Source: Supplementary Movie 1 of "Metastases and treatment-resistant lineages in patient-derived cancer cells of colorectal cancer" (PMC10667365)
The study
The authors grow human colorectal cancer cells from surgical specimens as organoids in two-dimensional culture, mark cells that express the stem cell factor POU5F1 (OCT4) with EGFP driven by the POU5F1 promoter, and test how these cells behave in culture, under anticancer drugs and in mouse models of metastasis.

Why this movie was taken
It is the source recording for still images of cell division in the patient-derived line 603iCC, part of the basic description of how POU5F1-positive cells divide. No drug treatment is mentioned for it. It is a single-panel time-lapse. The colour bar in the frames is in micrometres (1.8 to 11 µm, from black through green, yellow and red to white), so colour appears to show cell height or thickness; the green is probably not EGFP. The imaging method is not stated. The scale bar runs from 0 to 40 µm. The frame interval and total duration are not stated.

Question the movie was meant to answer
How do a POU5F1-positive cell and its descendants divide over time, and how do the daughter cells compare with each other?

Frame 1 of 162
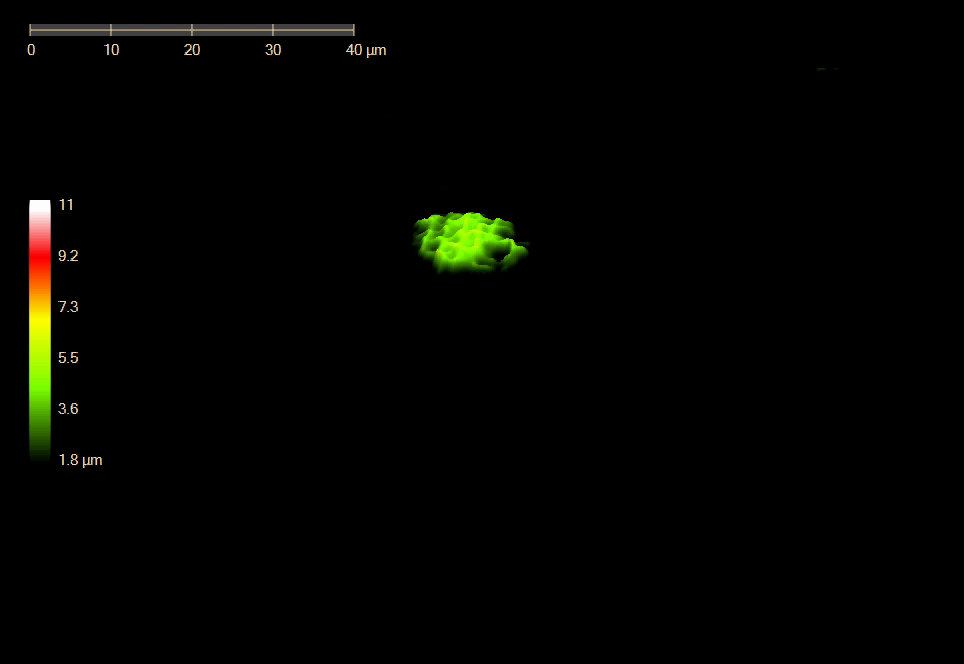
A single human colorectal cancer cell from the patient-derived line 603iCC is attached to the dish, probably in interphase. It spans roughly 14 µm, and the height scale puts most of it at about 3.5 to 5.5 µm, so it is spread rather than rounded up. Its uneven upper surface probably reflects the nucleus, organelles and cortical ruffles, although the height reconstruction may exaggerate the relief, and cytoplasm thinner than the 1.8 µm cutoff would not appear.

Adherent epithelial cells hold this low shape through integrin adhesions and the actin cytoskeleton. On entering mitosis they typically loosen those adhesions, while cortical actomyosin tension and osmotic pressure make them taller and rounder, giving the spindle room. An actomyosin ring then pinches the cell in two, and the daughters spread again. Height should therefore be a good readout of division here.

The study marks stem-like cells by EGFP driven from the POU5F1 promoter, but this signal reports height, so the founder's POU5F1 status rests on the authors' selection. The recording asks whether its descendants divide alike or diverge in size, shape, timing or behaviour; it cannot by itself show whether they share the same fate. With no neighbour of comparable height nearby, the lineage starts easy to trace, and no division is yet visible.

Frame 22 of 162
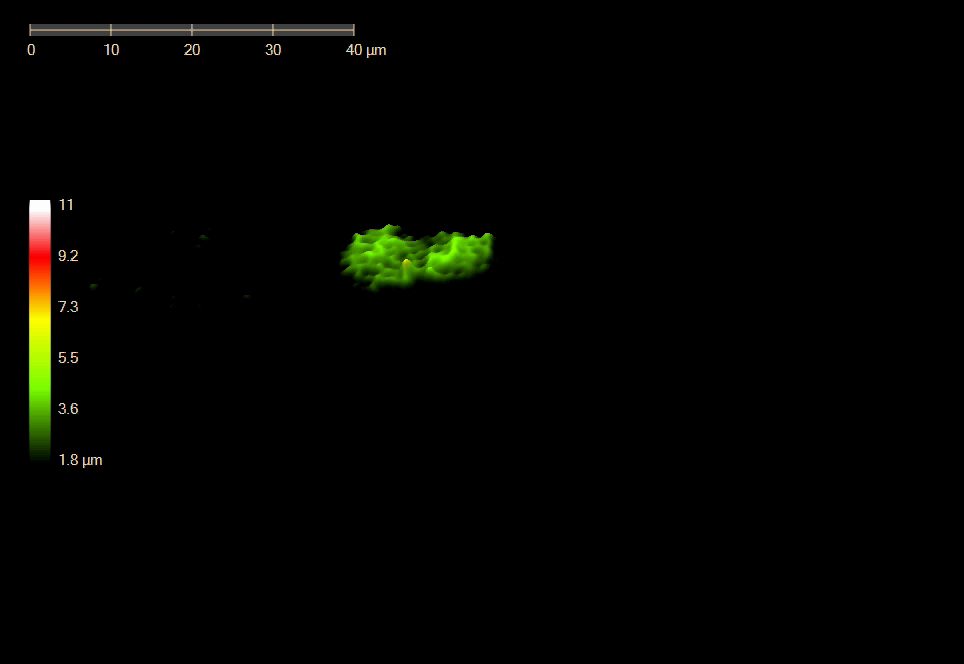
The founder has completed its first visible division, and its two daughters now lie flat side by side. It was still spread at frame 6, but at frame 7 it had drawn in and risen to around 11 µm, and by frame 8 its footprint had shrunk from about 14 to 8.5 µm, the rounding expected of mitosis. It was therefore probably in late G2 when the movie began. At frame 9 a cleft already splits it into two lobes that are both still about 11 µm tall, so furrowing follows full rounding within a frame or two; the spindle and contractile ring are inferred.

The daughters respread quickly, probably by rebuilding adhesions: they fall to about 5 to 7 µm at frame 10 and to mostly 3 to 4.5 µm by frame 12, and now cover about 19 µm together. They stay in contact, and their border, hard to make out at frames 15 and 19, is visible again. A small peak there could be a midbody remnant or a ruffle, so final abscission is uncertain. One lobe flattens a frame or two before the other, but just after the split their footprints and heights nearly match, with no convincing asymmetry yet.

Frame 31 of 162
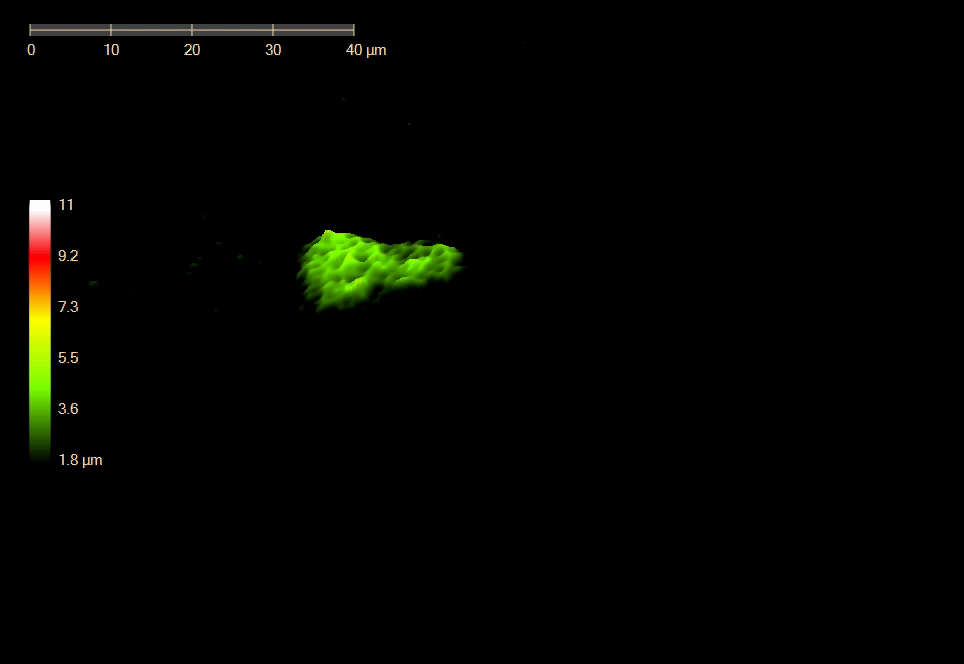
The daughters are in interphase, moving together while their shapes begin to diverge. A cleft between them opens at frames 23 to 25, is complete above the cutoff at frame 24, and narrows again from frame 26, so they tug slightly apart and press together again. They probably stay joined near the substrate, since a thin link below the 1.8 µm cutoff would be hidden; cadherin contacts or an uncut midbody bridge could hold them. The peak beside their border shrinks by frame 25 but rises again at frames 28 to 30 on the larger daughter's edge, which fits a recurring ruffle better than a midbody remnant.

From frame 25 the pair shifts about 4 to 5 µm, led by one daughter. That leader broadens into a wide, roughly 10 µm footprint, with a raised point at its margin, probably a ruffle, while the sister trails, narrower. Actin-driven protrusion in the leader and traction through the contact would explain this. Both remain about 3 to 4 µm high, so neither is rounding for mitosis. The gap at frame 24 allows a clean comparison: the leader covers about 1.5 times its sister's area at the same height, whereas they nearly matched just after the split. The leader may have grown more, although cytoplasm below the cutoff could be hidden in the sister; neither says anything yet about fate.

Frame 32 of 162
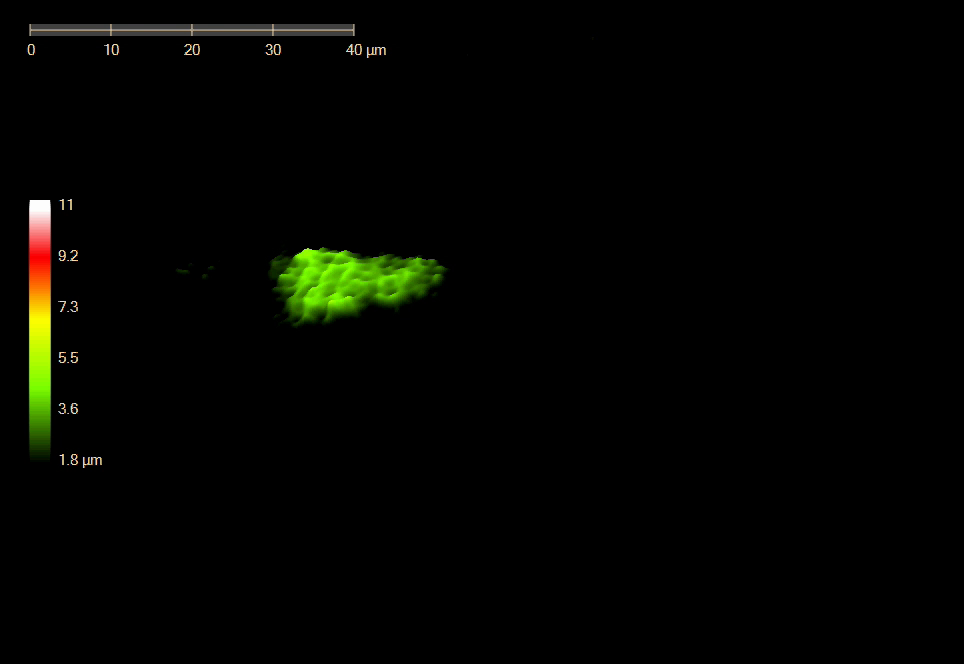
The daughters remain a joined, flat interphase pair, and most of the change in this single step is probably drift of the field rather than crawling. The leader's front edge moves about 3 µm and the sister's rear about 2 µm, and the whole pair also shifts toward the viewer with its outline largely kept; in the preceding steps it moved only about 1 µm. No neighbour is in view to act as a fixed reference, so some real migration cannot be excluded.

The pair measures about 21 to 22 µm, only about 1 µm longer than before, and in an oblique view a cell that comes nearer also looks larger. A low fringe near the 1.8 µm cutoff appears at the leader's front, as expected of an actin-driven lamellipodium, but one frame cannot show that it lasts.

The sister stays attached, and the waist between the two is less marked, consistent with tight contact but not proof of a mature junction. The raised point on the leader's margin persists but is less prominent, which fits a changing ruffle. Both cells remain low, with no sign of mitotic rounding.

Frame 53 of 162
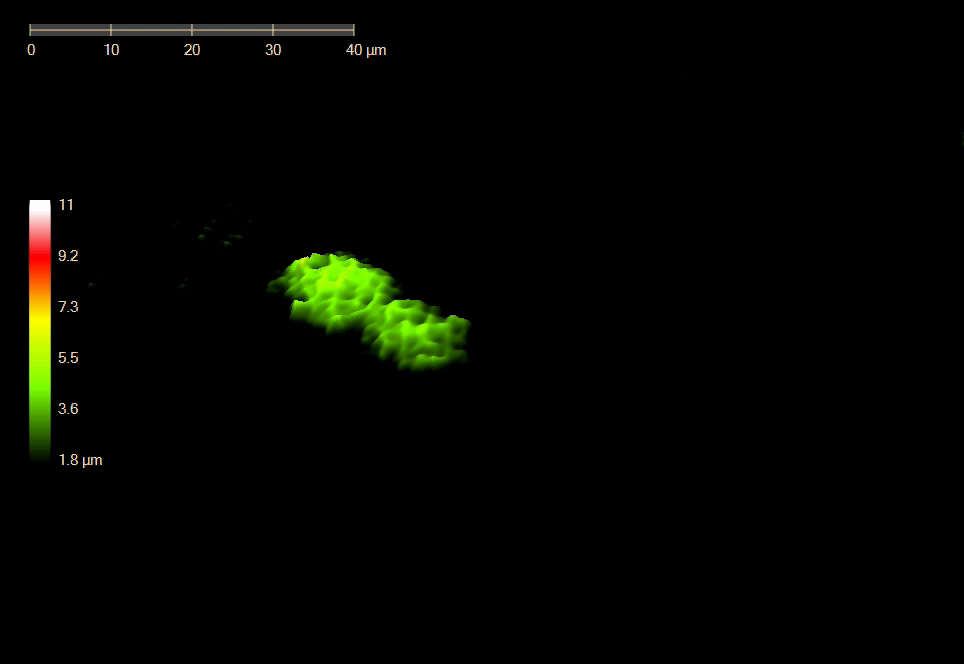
The daughters remain a joined interphase pair, and their main movement is now a pivot around their shared contact. The low fringe at the leader's front is gone by frame 35, so the lamellipodium suggested at frame 32 did not last. Over frames 33 to 35 the pair also returns by about 3 to 4 µm as a unit, almost exactly undoing the earlier jump, and a similar jump recurs at frame 37, so these sudden shifts were probably field drift rather than leader-and-follower migration. Drift cannot explain the pivot: from about frame 40 the smaller sister swings several micrometres sideways while the larger cell stays near its place. Competing protrusions and traction across an adhesive contact would probably produce this turning without net migration.

The sister, narrow at frame 35, is broad again by frame 53, which weakens the earlier impression of diverging shape and favours reversible spreading. The larger cell keeps a wider footprint and stands slightly higher, mostly 4 to 5 µm, and the pair covers more area than before. This may reflect interphase growth, although cells nearer the viewer also look larger; both remain well below the mitotic height of about 11 µm.

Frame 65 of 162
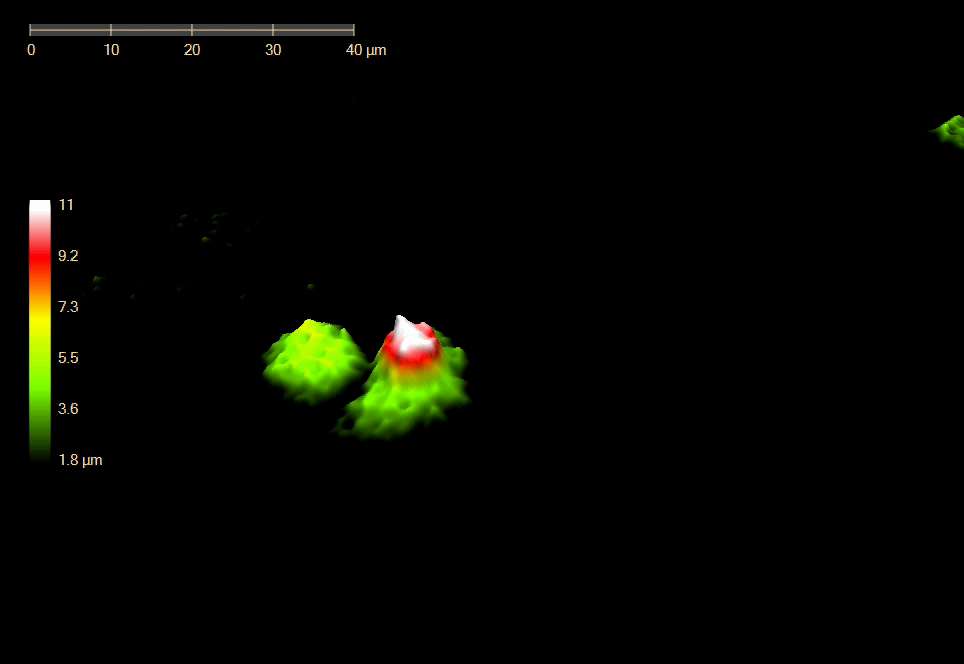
The larger daughter has divided, while its smaller sister stays in interphase. The pair is still low at frame 62, but at frame 63 the larger cell stands about 11 µm high, matching the founder's mitotic rounding, with the flat sister against its side. This supports the earlier suggestion that its wider footprint reflected growth. At frame 64 a cleft has cut this dome into two tall lobes, one at the free side and one beside the sister, so furrowing again follows rounding within about one frame.

By frame 65 there are therefore three cells. The granddaughter on the free side has already flattened to about 4 to 6 µm and lies apart, about 13 µm across. Its twin still reaches about 11 µm and rests on or against the sister, which forms a broad, flat skirt around it; no edge between those two is resolved.

About 55 frames separate this split from the founder's, and the sister did not divide with its twin. The daughters thus cycle asynchronously, with the smaller one behind, which does not by itself imply different fates. Another cell enters at the field's edge; its lineage is unknown.

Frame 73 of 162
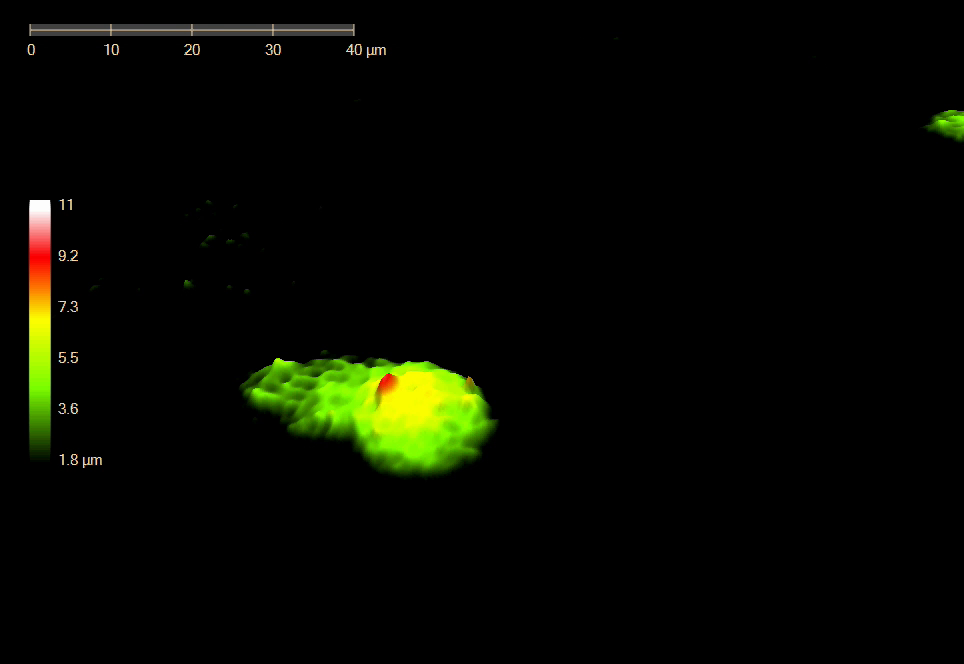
The taller granddaughter is leaving mitosis and probably respreading over or against its aunt cell. Its peak sinks from about 11 µm at frame 65 to mostly 6 to 7 µm by frame 73, while the mound broadens to about 17 µm. Since the split at frame 64 left this cell beside the flat aunt, the mound should hold two cells, though only a gentle change in height marks them and no clear border is resolved.

Its sister has flattened sooner, to about 3 to 4 µm by frame 68, and lengthened to roughly 15 µm. The slower descent probably reflects position, because a cell perched on a neighbour must find free substrate before integrin adhesions can pull it flat; unequal fate is not needed to explain it.

From about frame 69 the spread cell closes its gap with the mound, re-forming one cluster, perhaps through cadherin contacts. A small peak near 9 µm persists by this border, possibly a ruffle, bleb or midbody remnant.

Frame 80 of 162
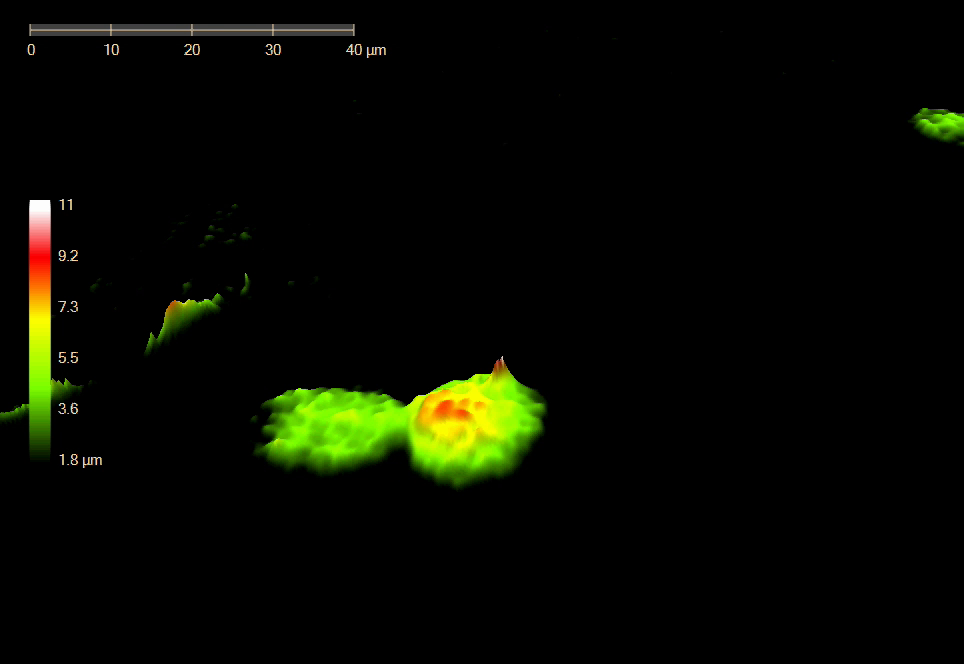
The cluster is splitting into two parts that stay joined by a narrow neck. Through frame 79 the spread granddaughter and the mound remain broadly joined while the mound's outer edge advances about 3 µm. By frame 80 the mound has shifted another 3 µm or so, and a cleft leaves a link roughly 3 µm wide. The spread cell's far edge hardly moves and the unrelated cell at the field's edge does not shift with the mound, so drift is unlikely. Opposed traction, with the remaining contact resisting it, probably explains the stretching.

The mound also climbs from about 6 to 7 µm to patches near 8 to 8.5 µm, reversing its descent. This could be contraction or the start of the aunt's rounding, but streaks elsewhere at frame 80 suggest some reconstruction error. At frames 77 to 79 a rounded dome with a steep curved edge stands on the side nearest the spread cell, as expected if the perched granddaughter still lies over or against the aunt, although a thick nuclear region in one cell could look similar.

The peak by the border fades by frame 77, favouring a transient ruffle or bleb; another at the mound's outer margin persists.

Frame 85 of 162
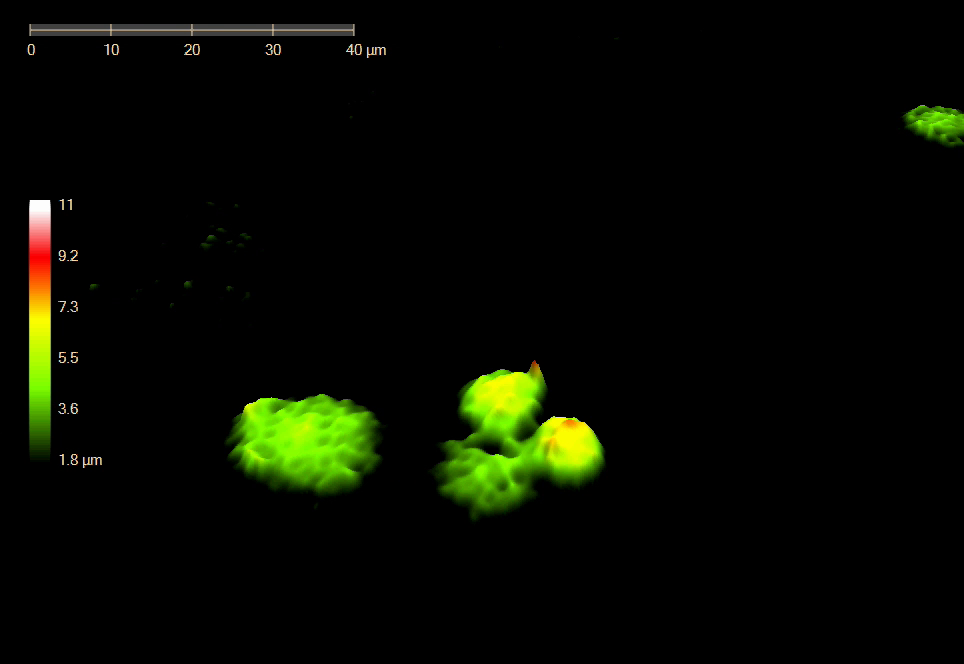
The mound has rounded and separated into three cells. Its link to the spread granddaughter drops out of view at frame 81, then the whole mound contracts to about 14 µm across and exceeds 11 µm in height by frames 82 to 83. This favours mitotic contraction over the reconstruction error considered at frame 80.

By frame 84, three clefts separate three similarly tall lobes, each about 7 to 9 µm wide, that still meet at a central ridge, probably through actomyosin furrowing. The simplest count is an ordinary division: the mound entered with two cells, so one dividing aunt beside the perched granddaughter gives three. The aunt would then have taken about 75 frames, against 55 for its sister. Yet no cell stays behind as a flat skirt, as the aunt did at frame 63, and the three lobes look alike, which resembles a tripolar division. That would require the perched cell to have fused back with the aunt first; in other cancer cells, cytokinesis failure or fusion does lead to multipolar division (PMC6721694). Without labelled chromosomes or membranes, this remains open.

By frame 85 the lobe nearest the spread granddaughter's side has flattened to about 3 to 4 µm while two remain near 6 to 7 µm. It put out low feet at frame 83, so it may be the cell that was not in mitosis. Thin links persist, so abscission may be incomplete; unequal respreading does not establish different fates.

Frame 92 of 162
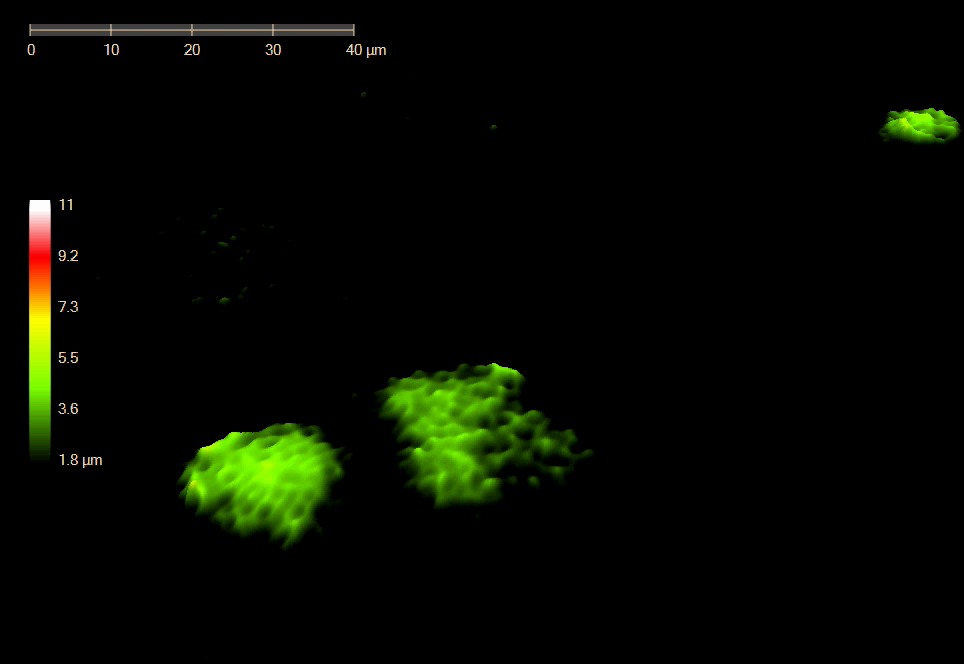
The three new cells are leaving mitosis, respreading and gathering into one low cluster. The two that were still tall drop to about 4 to 5 µm by frame 86 and lower by frame 87, so their lag was brief. All three then have separate visible outlines, although thin bridges below the cutoff could persist.

By frame 89 they touch again, and by frame 92 two are so closely joined that their border is lost. Spreading lamellae probably brought their edges together, with cadherins perhaps holding them. The third spreads thinnest, near 2 to 3 µm; gaps in it are probably cytoplasm below the cutoff rather than real holes.

Each looks smaller and thinner than the older granddaughter, which stays near 4 to 5 µm. This mildly favours a three-way split, but hidden cytoplasm makes volumes uncertain. The older granddaughter also shifts several micrometres, partly perhaps by drift, since the field-edge cell moves too, and stays apart from the cluster.

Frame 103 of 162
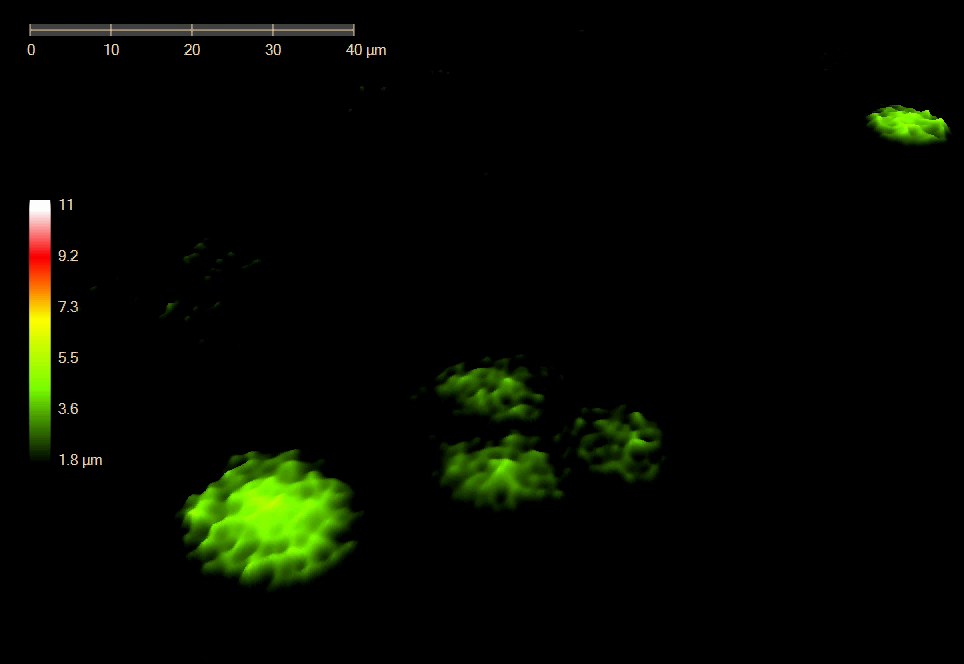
The three new cells have come apart and settled into thin, flat interphase shapes. The third joins its neighbours only by a narrow neck at frames 96 to 97, the other two divide along a cleft by frame 99, and all three look separate by frame 101. The trio also shifts 7 to 9 µm away from the larger spread cell, while the field-edge cell barely moves. Active crawling and weak mutual adhesion probably explain this, though cytoplasm below the cutoff may still touch.

All three are similarly small, about 8 to 14 µm across and 2 to 3.5 µm high. The larger cell is about 22 µm wide and mostly 3.5 to 4.5 µm high, and its outline has broadened, perhaps through interphase growth, though it also lies nearer the viewer.

That contrast bears on the lineage. The larger cell is the granddaughter freed at frame 64, and if one of the trio is its twin, that twin has failed to grow in step with it. A three-way split of the mound would explain three small cells more easily, but only if the perched cell had first fused with its aunt.

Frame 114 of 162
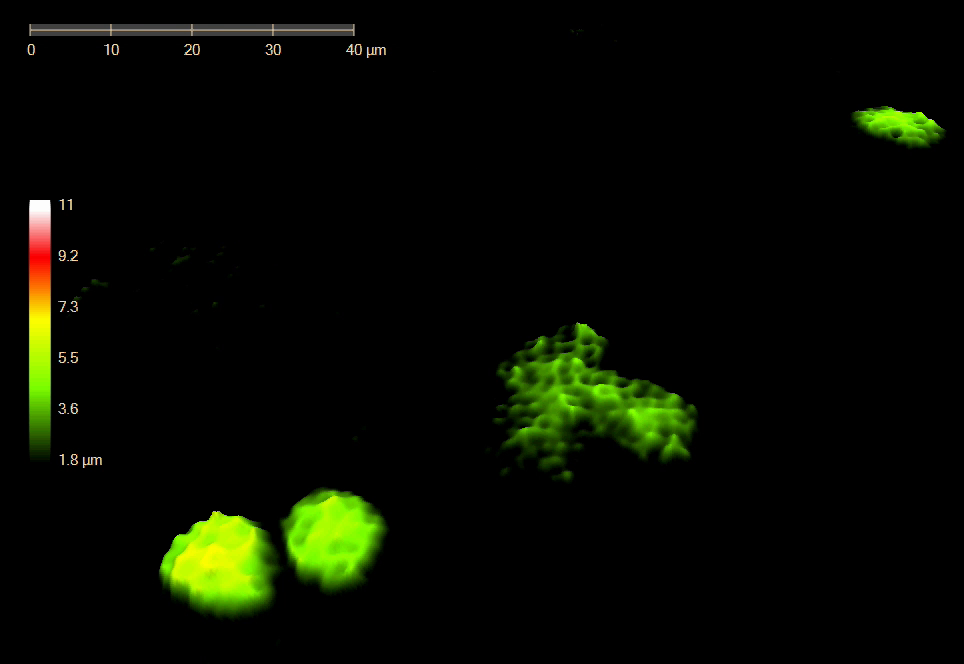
The larger spread cell completes an apparently ordinary two-way division. It stays broad and low through frame 109, contracts from about 23 to 20 µm across at frame 110 as it thickens, then rounds to about 14 to 15 µm across and up to 11 µm tall at frames 111 to 112. At frame 113 a cleft already separates two lobes that are both still about 11 µm tall, so furrowing again takes about one frame. By frame 114 the two daughters stand about 13 to 15 µm across with a visible gap, though a thin midbody bridge could remain hidden. They differ modestly in height, about 6 versus 5 µm, which may reflect uneven respreading rather than fate.

This split comes about 49 frames after the cell's own birth at frame 64, slightly sooner than the 55 frames its mother took, so this branch keeps a fairly regular cycle.

Meanwhile the three thin cells rejoin: two merge outlines around frames 110 to 112, and the third follows at frame 113. Spreading edges probably brought them back into contact, so their earlier separation was reversible.

